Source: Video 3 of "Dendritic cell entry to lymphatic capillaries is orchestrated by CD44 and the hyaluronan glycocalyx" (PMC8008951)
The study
The authors ask how hyaluronan, a sugar polymer coating dendritic cells, is held on the cell surface, and whether its receptor CD44 plays any part in how these cells interact with lymphatic endothelium, where LYVE-1 is another hyaluronan receptor. They use cultured human and mouse cells and mouse skin.

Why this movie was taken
It is an antibody-treatment condition, to be compared with control IgG in other movies. LPS-matured human monocyte-derived dendritic cells (green, CMFDA tracker dye) were preincubated for 30 min with the anti-CD44 antibody IM7, used to interfere with CD44-hyaluronan binding, then added to a monolayer of primary human lymphatic endothelial cells. Red is LYVE-1 on the endothelial cells, labelled with the non-blocking antibody 6A-DyLight 650. Single panel, spinning disc confocal time-lapse at 37 °C, 20× objective. The printed clock (min:sec) runs from 00:00 to 59:45 over 240 frames, about 15 s apart. Scale bar 100 µm.

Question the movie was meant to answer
How do IM7-treated dendritic cells move and behave on the endothelial monolayer, and does the LYVE-1 label change around them?

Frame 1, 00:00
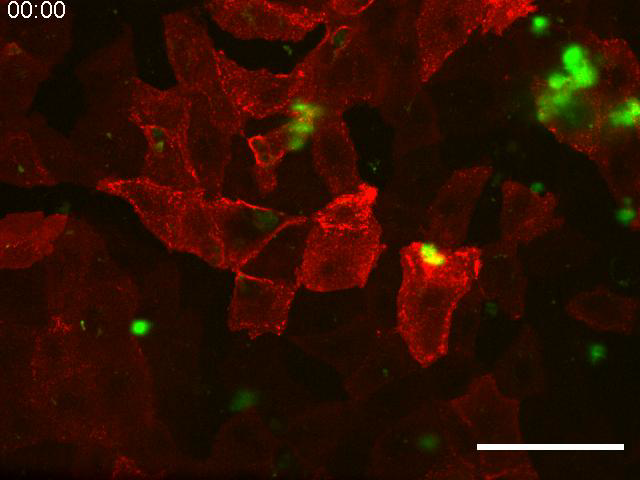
Lymphatic endothelial cells line the vessels through which mature dendritic cells leave tissue for lymph nodes. Earlier work showed that dendritic cells carry a hyaluronan coat that LYVE-1 on the endothelium can grip, and that within minutes of contact LYVE-1 gathers around adhering cells in ring- or cup-like structures before they cross (PMC8393520). LYVE-1 binds hyaluronan weakly unless it is clustered, so the density of both partners should matter. CD44 is a candidate anchor for that coat. IM7 tests whether disturbing CD44-hyaluronan binding alters adhesion, crawling or LYVE-1 recruitment; because the 6A label is non-blocking, LYVE-1 should still be free to bind.

At the start, the endothelial cells differ widely in surface LYVE-1: some are densely speckled and outlined along their margins, while neighbours are so faint that dark areas could be either LYVE-1-poor cells or gaps. The dendritic cells are mostly compact and about 10–15 µm across, some single and others in clusters, as expected soon after landing. Several are blurred, probably because they still sit above the monolayer's focal plane. One lies over the densest LYVE-1 patch of a strongly positive endothelial cell. That patch reaches well beyond the dendritic cell, so it may simply be the endothelial cell's own receptor; overlap alone does not show binding. No distinct LYVE-1 ring surrounds the well-focused dendritic cells yet; movement remains to be seen.

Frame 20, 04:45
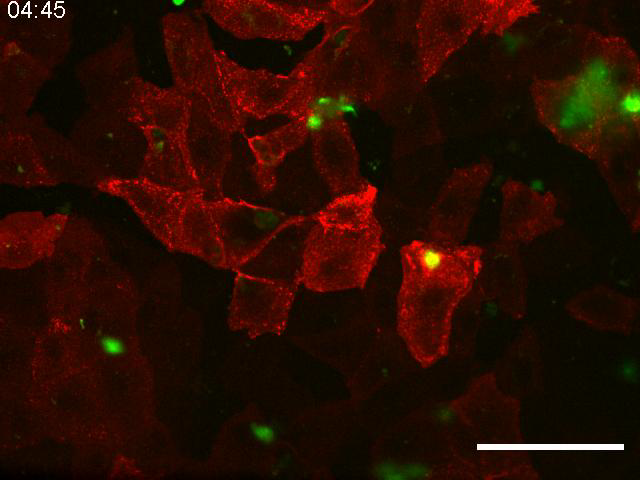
IM7-treated dendritic cells are moving over the endothelium, but several change height as they go, so their contact is probably loose. The cell beside the faint LYVE-1 area at lower left shifts about 16 µm one way, reverses near 02:00, then covers some 37 µm by 04:45, roughly 13 µm/min. It blurs and dims strongly through the turn and sharpens again near 04:00 while LYVE-1 speckles stay sharp, so it probably lifted partly off the surface. Crawling and loose drift both remain possible, although a neighbour heads a different way at the same time, which argues against one uniform flow. That neighbour sharpens and puts out a short process by 02:00, then dims again while moving about 20 µm, so it has not settled. Beside the central dark gap, the clustered cells rearrange and put out short processes.

The cell on the strongly LYVE-1-positive endothelial cell barely travels but changes from lobed to compact, so it may be held there while its cortex stays active. The large cluster blurs after about 02:30, so those cells have probably changed height; up or down is unclear. LYVE-1 itself keeps its pattern, with no clear ring around any dendritic cell. Without the IgG control, none of this can be credited to IM7.

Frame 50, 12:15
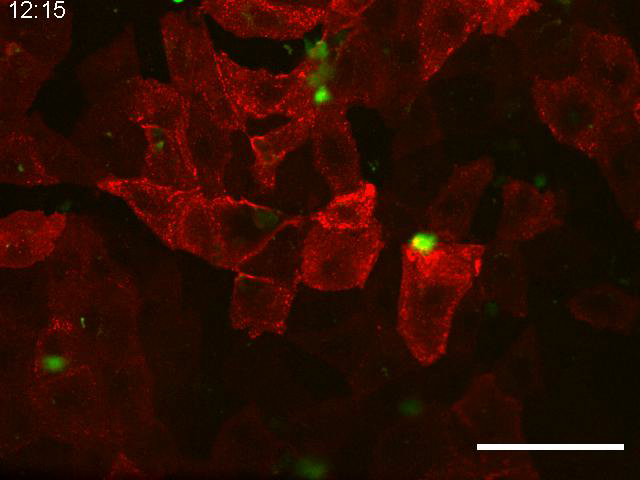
IM7-treated dendritic cells keep moving, now mostly over short distances, while some contacts prove temporary. The cell over the faint LYVE-1 area at lower left covers about 13 µm by 06:00, then slows, ending roughly 40 µm from its starting point. The cell on the strongly LYVE-1-positive endothelial cell stops looking held in place: it turns lobed from about 07:15, shifts some 10 µm and rounds up across that cell's margin. The dense LYVE-1 patch it covered stays where it was as the dendritic cell moves off, losing no more signal than the rest of that endothelial cell. That receptor therefore belongs to the endothelium and neither follows the dendritic cell nor depends on it. The cell may be probing the border, but this view cannot show whether it goes beneath. The central clustered cells string out toward the upper gap.

The large blurred cluster leaves together at the edge of the field, mostly between 07:15 and 08:30. That is faster than its neighbours crawl, so it was probably loosely attached and drifting. The endothelium it exposes keeps its LYVE-1 speckles, with no lasting clearing or ring. The cell below the central group stays blurred as it moves toward the field edge. LYVE-1 elsewhere is essentially unchanged.

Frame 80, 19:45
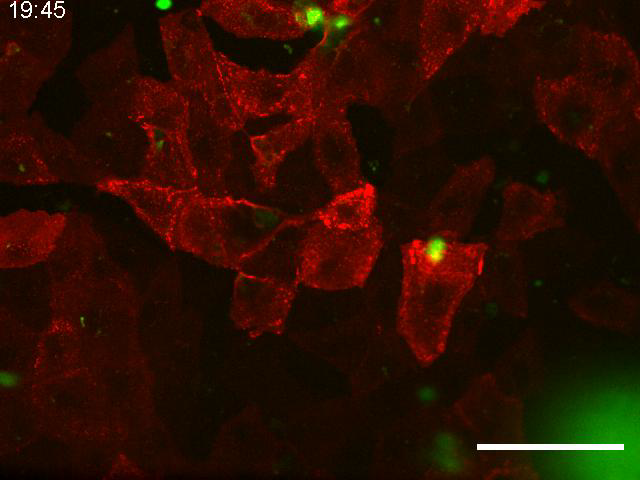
IM7-treated dendritic cells still crawl and reshape their cortex, and the one on the strongly LYVE-1-positive endothelial cell now behaves as if confined there. By 13:30 it has pulled back from the margin I thought it might cross. It then spreads into irregular, two-lobed shapes, and by 19:45 is compact again near the border, only about 10 µm from where it began. Repeated protrusion without net travel suggests that adhesion or the cell edge limits it. The corner it uncovers has dense LYVE-1 clumps, but that margin was already bright, so they are not clear evidence of recruitment, and no ring forms.

The central group instead migrates tens of micrometres past the upper gap, leaving LYVE-1 speckles behind it largely unchanged. The lower-left cell backtracks briefly around 17:15, then nears the field edge, which fits crawling rather than steady drift. The large haze entering at lower right is probably a floating cell clump far above focus, so it says nothing about adhesion.

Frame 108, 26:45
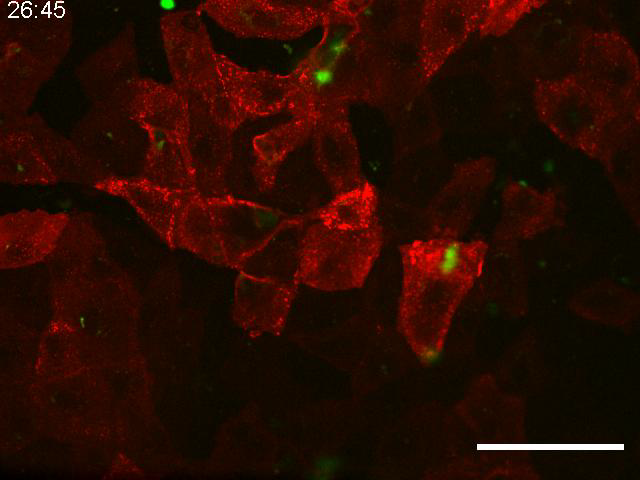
IM7-treated dendritic cells are changing direction rather than leaving the endothelium. The cell on the strongly LYVE-1-positive endothelial cell alternates between two-lobed and rounded shapes and ends about 12 µm further inward, so the margin alone does not hold it. Such cycling probably reflects cortical contraction while part of the cell stays adherent. LYVE-1 along the upper margin it uncovers changes by well under a tenth and the corner clumps dim slightly, so there is no sign of gathering, and still no ring encloses the dendritic cell.

The blurred cell below covers roughly 25 µm, mostly after 22:00, then pauses at this endothelial cell's pointed end. Its steady approach and stop suggest crawling despite the blur, though attraction to LYVE-1 would be a guess. The upper group doubles back: one cell becomes compact at the endothelial junction below the gap, while another stretches along its edge. LYVE-1 elsewhere keeps its pattern. The large haze leaves by 22:00, consistent with a floating clump.

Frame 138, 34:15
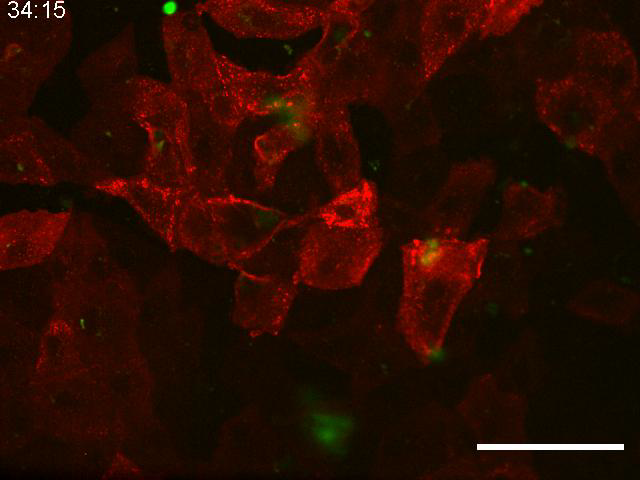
IM7-treated dendritic cells keep remodelling without settling permanently. The one on the strongly LYVE-1-positive endothelial cell rounds up and dims by 29:15, re-forms as a bright compact body at 31:45, then becomes lobed again. It ends about 13 µm away, near the opposite corner of the same endothelial cell. Because the LYVE-1 detail stays sharp, this probably reflects flattening or a change in height; passage beneath cannot be excluded. The corner LYVE-1 clumps fade by about a sixth even as the dendritic cell returns toward them, so it is not gathering receptor, and no ring forms.

The blurred cell at the pointed end moves along the flank by 29:15 and returns by 34:15, so it may be tracking the endothelial edge. The pair below the upper gap stays in place until 29:15, then blurs, elongates and crosses roughly 30 µm of LYVE-1-positive endothelium, leaving its pattern largely unchanged.

A small, faint CMFDA-labelled body, perhaps an out-of-focus dendritic cell or fragment, crosses about 20 µm of LYVE-1-poor surface. By about 31:15 it rests against the margin of another LYVE-1-positive cell, where LYVE-1 does not rise. Blurred dendritic cells near the lower edge separate, merge and reshape while remaining nearby; attachment is unproven.

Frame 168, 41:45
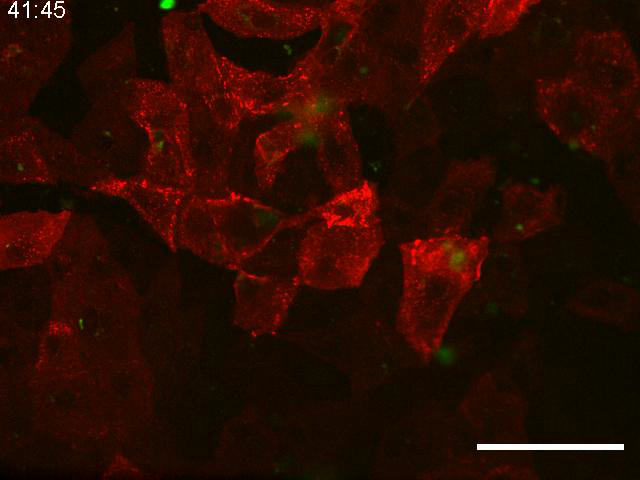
IM7-treated dendritic cells keep searching locally. The one on the strongly LYVE-1-positive endothelial cell backs toward one corner by 36:45, rounds up at the margin by 39:15, then travels along the upper end, ending about 20–25 µm from that corner without leaving the cell. The LYVE-1 there looks more even mainly because its corner clumps and dense patch fade by a few per cent. The part of the cell the dendritic cell moves onto gains no LYVE-1, so the receptor is not being redistributed toward it, and no cup or ring follows.

The upper group pulls back toward the endothelial junction and remodels there. Both sites brighten near 39:15 and dim by 41:45, while the LYVE-1 detail keeps its sharpness and the cell at the pointed end does not brighten with them. Separate changes in cell height are therefore likely, though a small shared focus change could contribute.

The blurred cell at the pointed end shifts but stays close, so prolonged contact is possible. The lower cluster moves off the field edge by 38:00 and briefly reappears at 40:30, which weakens the idea that it is anchored there.

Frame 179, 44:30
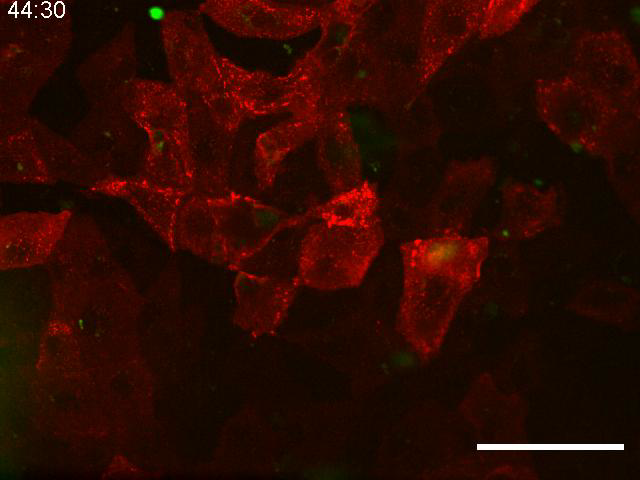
IM7-treated dendritic cells now break contact and reposition quickly. The one on the strongly LYVE-1-positive endothelial cell stretches along the upper margin by 43:00, narrows and turns across it by 44:00, then pulls back inside within 30 seconds. The abrupt return looks more like a retracting protrusion than steady crawling; again there is no visible crossing.

The diffuse LYVE-1 overlapping this dendritic cell at 44:30 is no brighter than the same surface was without it, so it is the endothelial cell's own receptor seen together with a blurred, dim dendritic cell. The same holds at the junction as the upper group leaves: the mixed signal fades with the dendritic cells while the LYVE-1 below stays. Endothelial clumps stay in place, without a cup.

The upper group travels about 35–40 µm over the LYVE-1-poor gap while blurring, so it is probably lifting away. The cell at the pointed end rounds the tip, covering over 20 µm in about 30 seconds around 44:00, so its attachment is probably loose. Their opposite directions argue against uniform flow.

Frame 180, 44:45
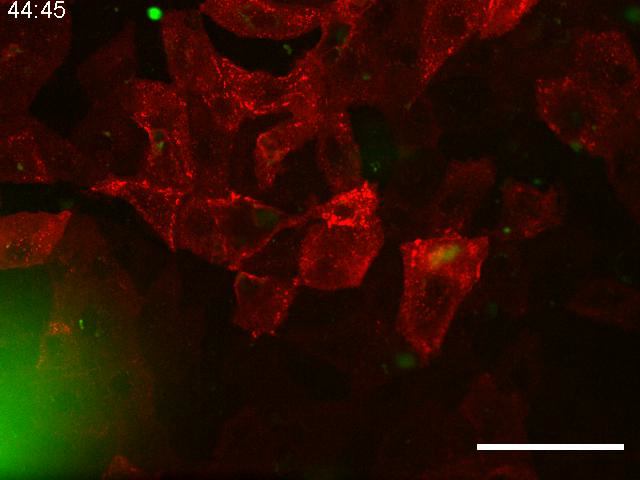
A large mass of CMFDA-labelled dendritic cells, probably a floating clump, sweeps in over the lower-left endothelium. Its edge was barely present at 44:30, yet 15 seconds later its glow reaches roughly 75–100 µm into the field, far too fast for crawling. The glow has no cell outlines, which fits material well above focus carried by medium movement. The faint LYVE-1 patch beneath keeps its speckles and shape, so there is no evidence of endothelial contact or recruitment.

The glow adds nothing to the LYVE-1 signal over LYVE-1-poor areas, so CMFDA does not bleed into that channel. This supports reading the overlap at the crawling cell as endothelial LYVE-1 beneath it.

That dendritic cell narrows and tilts, staying inside the strongly LYVE-1-positive cell without a ring. The group over the gap fades further, supporting lifting, while the cell at the pointed end hardly moves, so its rapid shift has paused.

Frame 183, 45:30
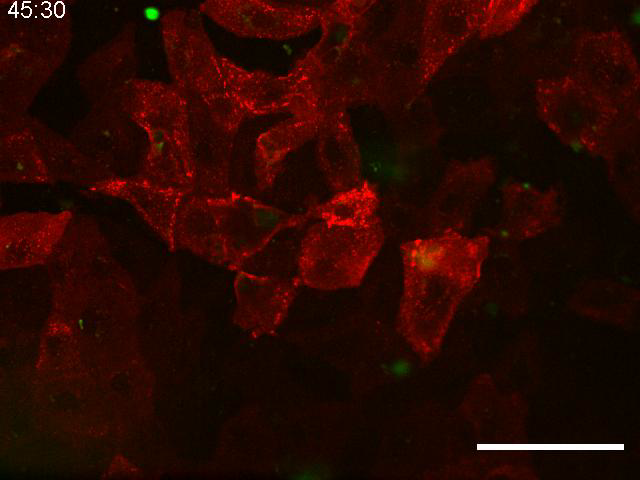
The floating dendritic-cell clump leaves the lower-left endothelium by 45:30 after its glow sinks toward the lower edge. This brief passage supports transport by the medium. The LYVE-1 patch beneath reappears with the same speckles and outline, so the clump left no sign of adhesion or receptor recruitment.

The dendritic cell on the strongly LYVE-1-positive endothelial cell shifts about 13 µm toward the upper-left corner, mostly by 45:15, then slows and becomes diffuse near the corner clumps. This quick move followed by reshaping probably reflects protrusion and rear contraction. The endothelial surface it uncovers stays LYVE-1-positive, so underlying receptor explains at least part of the overlapping haze; no ring forms at the new position.

The cell at the pointed end sharpens and moves only about 6 µm, so it may be settling closer to the monolayer. The upper group's blurred signal persists beside the gap, so my suggestion that it was lifting away was too firm.

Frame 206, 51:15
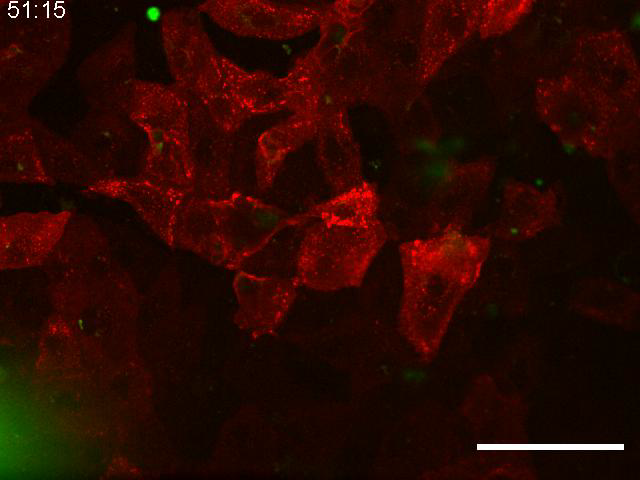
The IM7-treated dendritic cell on the strongly LYVE-1-positive endothelial cell proves able to leave it. It reaches the upper-left corner by 46:30, crosses the margin by 47:30 and lies compact on the LYVE-1-poor side at 48:30, roughly 20 µm from its start. It then turns back, straddles the margin in a lobed shape at 50:15 and fades along it by 51:15. Its long stay was therefore not fixed attachment, though the return may reflect some preference for this cell. Outside, its signal is almost purely CMFDA while the endothelial LYVE-1 remains, so the overlapping haze was mostly underlying receptor rather than label it carried. No ring forms.

The upper pair sharpens beside the gap, then shifts about 40 µm together between 49:15 and 50:15 while blurring, probably loosely attached or drifting. The cell at the pointed end stays nearby but dims, so my idea that it was settling is weakened. A floating clump's glow returns at lower left by 51:15, leaving the LYVE-1 pattern there unchanged.

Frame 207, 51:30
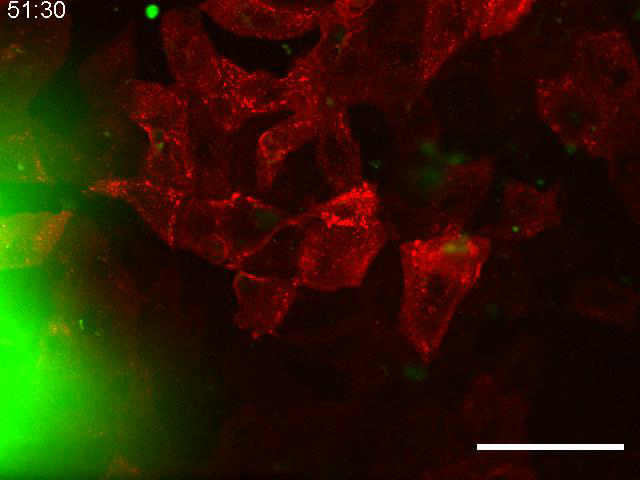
A floating clump of CMFDA-labelled dendritic cells, probably carried by the medium well above the monolayer, now passes over the left side of the endothelium. In 15 seconds its outline-free glow brightens sharply and extends more than 100 µm further along the field edge, much too fast for crawling. Beneath it, the LYVE-1-positive cells keep their margins and speckles, so their yellowish look is overlaid signal, not receptor recruitment or contact.

The dendritic cell on the strongly LYVE-1-positive endothelial cell brightens again as a short, elongated body just inside the upper margin. Its fading at 51:15 was therefore brief, better explained by reshaping or a small height change than by passage beneath. The neighbouring LYVE-1 clumps stay put and no ring forms.

The upper pair rearranges over only about 5 µm, and the cell at the pointed end barely moves. Whatever carries the clump is not sweeping them along, which is compatible with some attachment but does not prove it.

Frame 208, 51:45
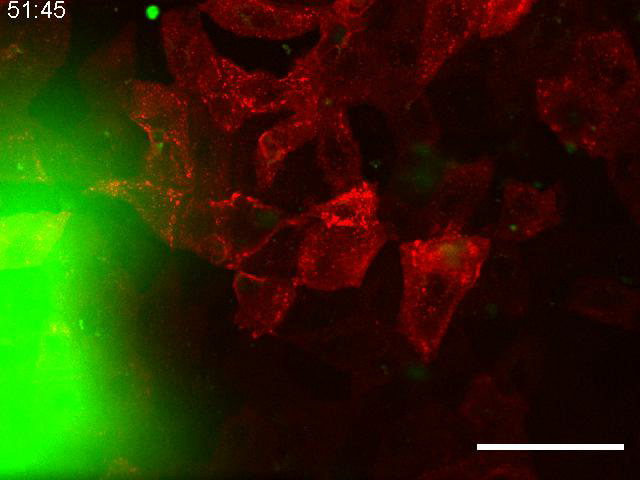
The floating clump of CMFDA-labelled dendritic cells drifts further over the left-hand endothelium, its saturated glow advancing roughly 25–50 µm in 15 seconds. That is still far too fast for crawling, and with no cell outlines it fits a mass well above the monolayer. Beneath it, the endothelial cells keep their LYVE-1 speckles and sharp, pointed margins, so their shift toward a mixed signal is light added from above, not receptor recruitment. A small CMFDA-positive fragment under the glow stays in place, so whatever moves the clump is not dragging material at the endothelial surface.

The dendritic cell on the strongly LYVE-1-positive endothelial cell softens from a short bar to a dimmer, diffuse patch, shifting only a few micrometres. Such quick alternation suggests continued reshaping or small height changes; no ring forms. The upper group draws together slightly and dims, remaining out of focus, and the cell at the pointed end moves only about 2 µm.

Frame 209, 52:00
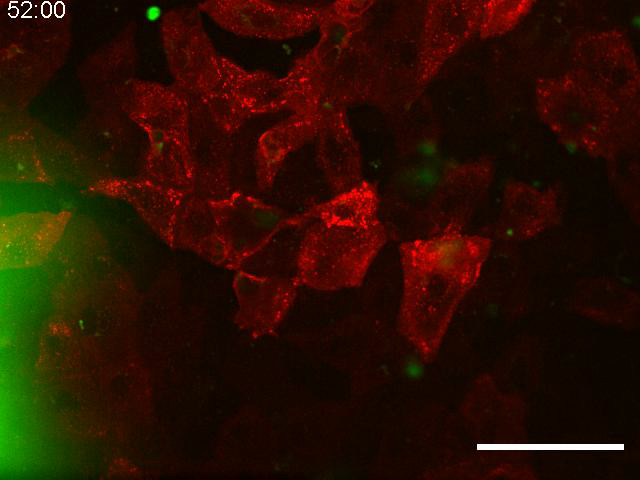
The floating clump of CMFDA-labelled dendritic cells swings back off the left-hand endothelium. Its glow retreats by some 50 µm or more in 15 seconds and loses most of its saturation. Reversing so soon after advancing fits a mass rocked or lifted by the medium rather than the steady onward drift I implied. The endothelial cells beneath again show LYVE-1 speckles and a small clump in their earlier positions, and the CMFDA-positive fragment beside them has not moved. The passage therefore left no visible receptor recruitment or attached cells where the surface is clear again; the far edge is still obscured.

The upper dendritic cells resolve into two separate blurred bodies about 20 µm apart, as one brightens; they are probably separating or changing height. The cell at the pointed end becomes brighter and more compact while moving only about 3 µm, perhaps rounding up or nearing focus. The one on the strongly LYVE-1-positive endothelial cell stays diffuse just inside the upper margin, without a ring.

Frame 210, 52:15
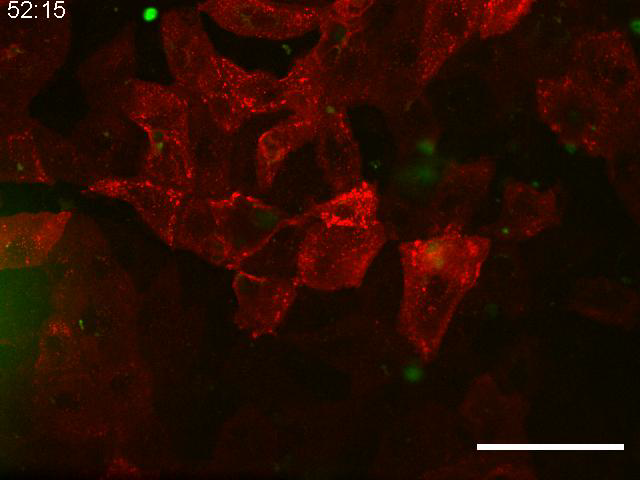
The floating clump of CMFDA-labelled dendritic cells has now almost left the left-hand endothelium: its glow shrinks to a faint haze at the field edge, having passed in about a minute. Such a fast entry and exit fits a mass carried by the medium, not cells crawling on the monolayer. The far-edge endothelial cells, hidden until now, show their LYVE-1 speckles and pointed margin again, and the mixed signal reverts mostly to LYVE-1. This supports the earlier reading of light added from above, with no lasting receptor recruitment and no adherent dendritic cell left behind. The CMFDA-positive fragment is still in place.

The dendritic cell on the strongly LYVE-1-positive endothelial cell shifts about 10 µm along the upper margin, back toward the upper-left corner, while staying diffuse. It is probably still crawling and reshaping there, and the LYVE-1 it uncovers looks unchanged, without a ring. The upper pair and the cell at the pointed end move only a few micrometres, so the clump's exit did not sweep them along.

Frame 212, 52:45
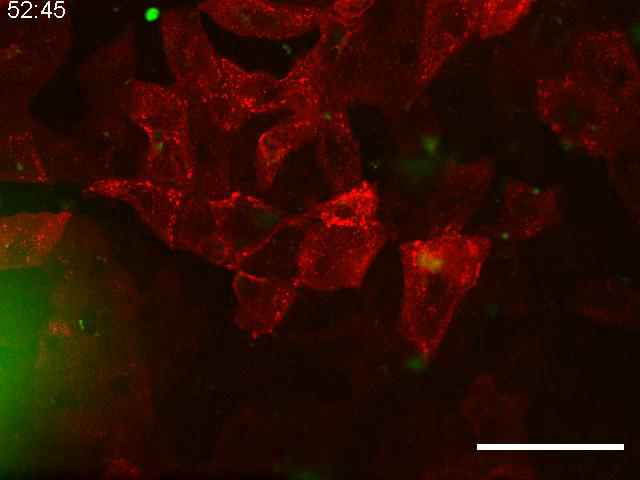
The floating clump of CMFDA-labelled dendritic cells returns over the left-hand endothelium, so I was wrong to treat its retreat as an exit. Its glow rises slightly by 52:30, then strongly by 52:45, spreading tens of micrometres into the field without cell outlines. This repeated approach and retreat fits a mass rocking or circling in the medium near the field edge. The endothelial cells below keep their LYVE-1 speckles and margins, and the small CMFDA-positive fragment stays put, so contact and receptor recruitment remain unsupported.

The dendritic cell on the strongly LYVE-1-positive endothelial cell shifts about 6 µm inward, away from the upper margin, and condenses from a diffuse patch into a brighter, irregular body. It is probably contracting or coming back toward focus while crawling; no LYVE-1 ring follows. The blurred cell at the pointed end moves about 6 µm back up to the tip and dims, consistent with loose, local contact. The upper pair only reshapes.

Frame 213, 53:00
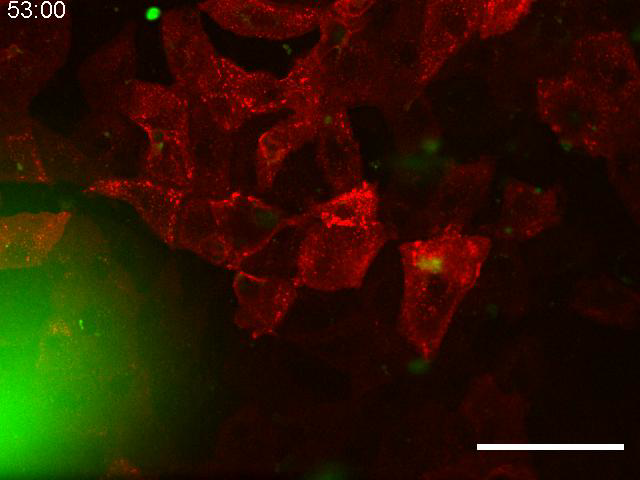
The floating clump of CMFDA-labelled dendritic cells swings further over the left-hand endothelium. Its outline-free glow spreads about 50 µm in 15 seconds and is now brightest toward the lower-left edge, again too fast for crawling and consistent with movement in the medium. Beneath it, the endothelial cells keep their pointed margin and LYVE-1 speckles in place, and the CMFDA-positive fragment does not shift, so the mixed signal is still overlaid light rather than receptor recruitment. A blurred dendritic-cell body at the lower edge shifts about 15 µm in the same direction, so it is probably also unattached and carried along.

The dendritic cell on the strongly LYVE-1-positive endothelial cell draws its irregular body into a brighter, short bar while moving only 2–3 µm. This continues the condensation seen at 52:45, probably through cortical contraction or a small height change, and no LYVE-1 ring forms. The cell at the pointed end moves about 3 µm and the upper pair stays nearly in place, so neither is swept along.

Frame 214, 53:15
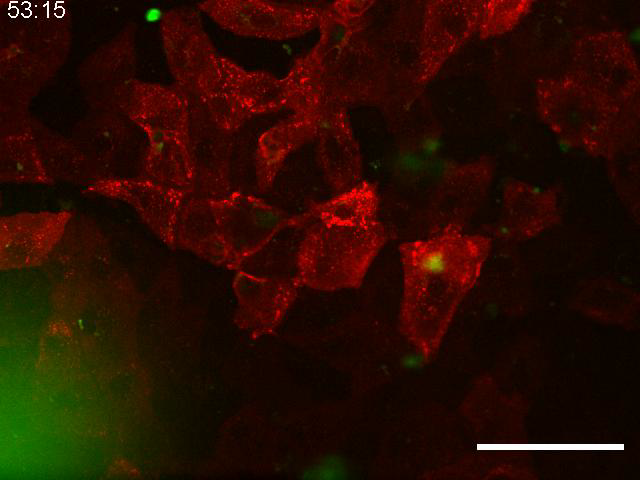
The floating clump of CMFDA-labelled dendritic cells recedes again toward the lower-left edge. Within 15 seconds its glow loses most of its saturation and pulls back by tens of micrometres, another reversal that fits a mass rocking in the medium. The endothelial cell near the edge returns to a mostly LYVE-1 signal with the same speckles and pointed margin, and the CMFDA-positive fragment stays fixed, so this pass also leaves no visible receptor recruitment. Faint LYVE-1 around dark, nucleus-like ovals suggests that part of this dim area is LYVE-1-poor endothelium rather than bare gap.

The dendritic cell on the strongly LYVE-1-positive endothelial cell rounds from a bar into a compact body, moving only 3–4 µm. Its cortex is probably still contracting, without a LYVE-1 ring. The cell at the pointed end shifts about 5 µm and remains close.

The blurred body at the lower edge brightens and shifts only about 3 µm while the clump retreats, which weakens my suggestion that both were carried together.

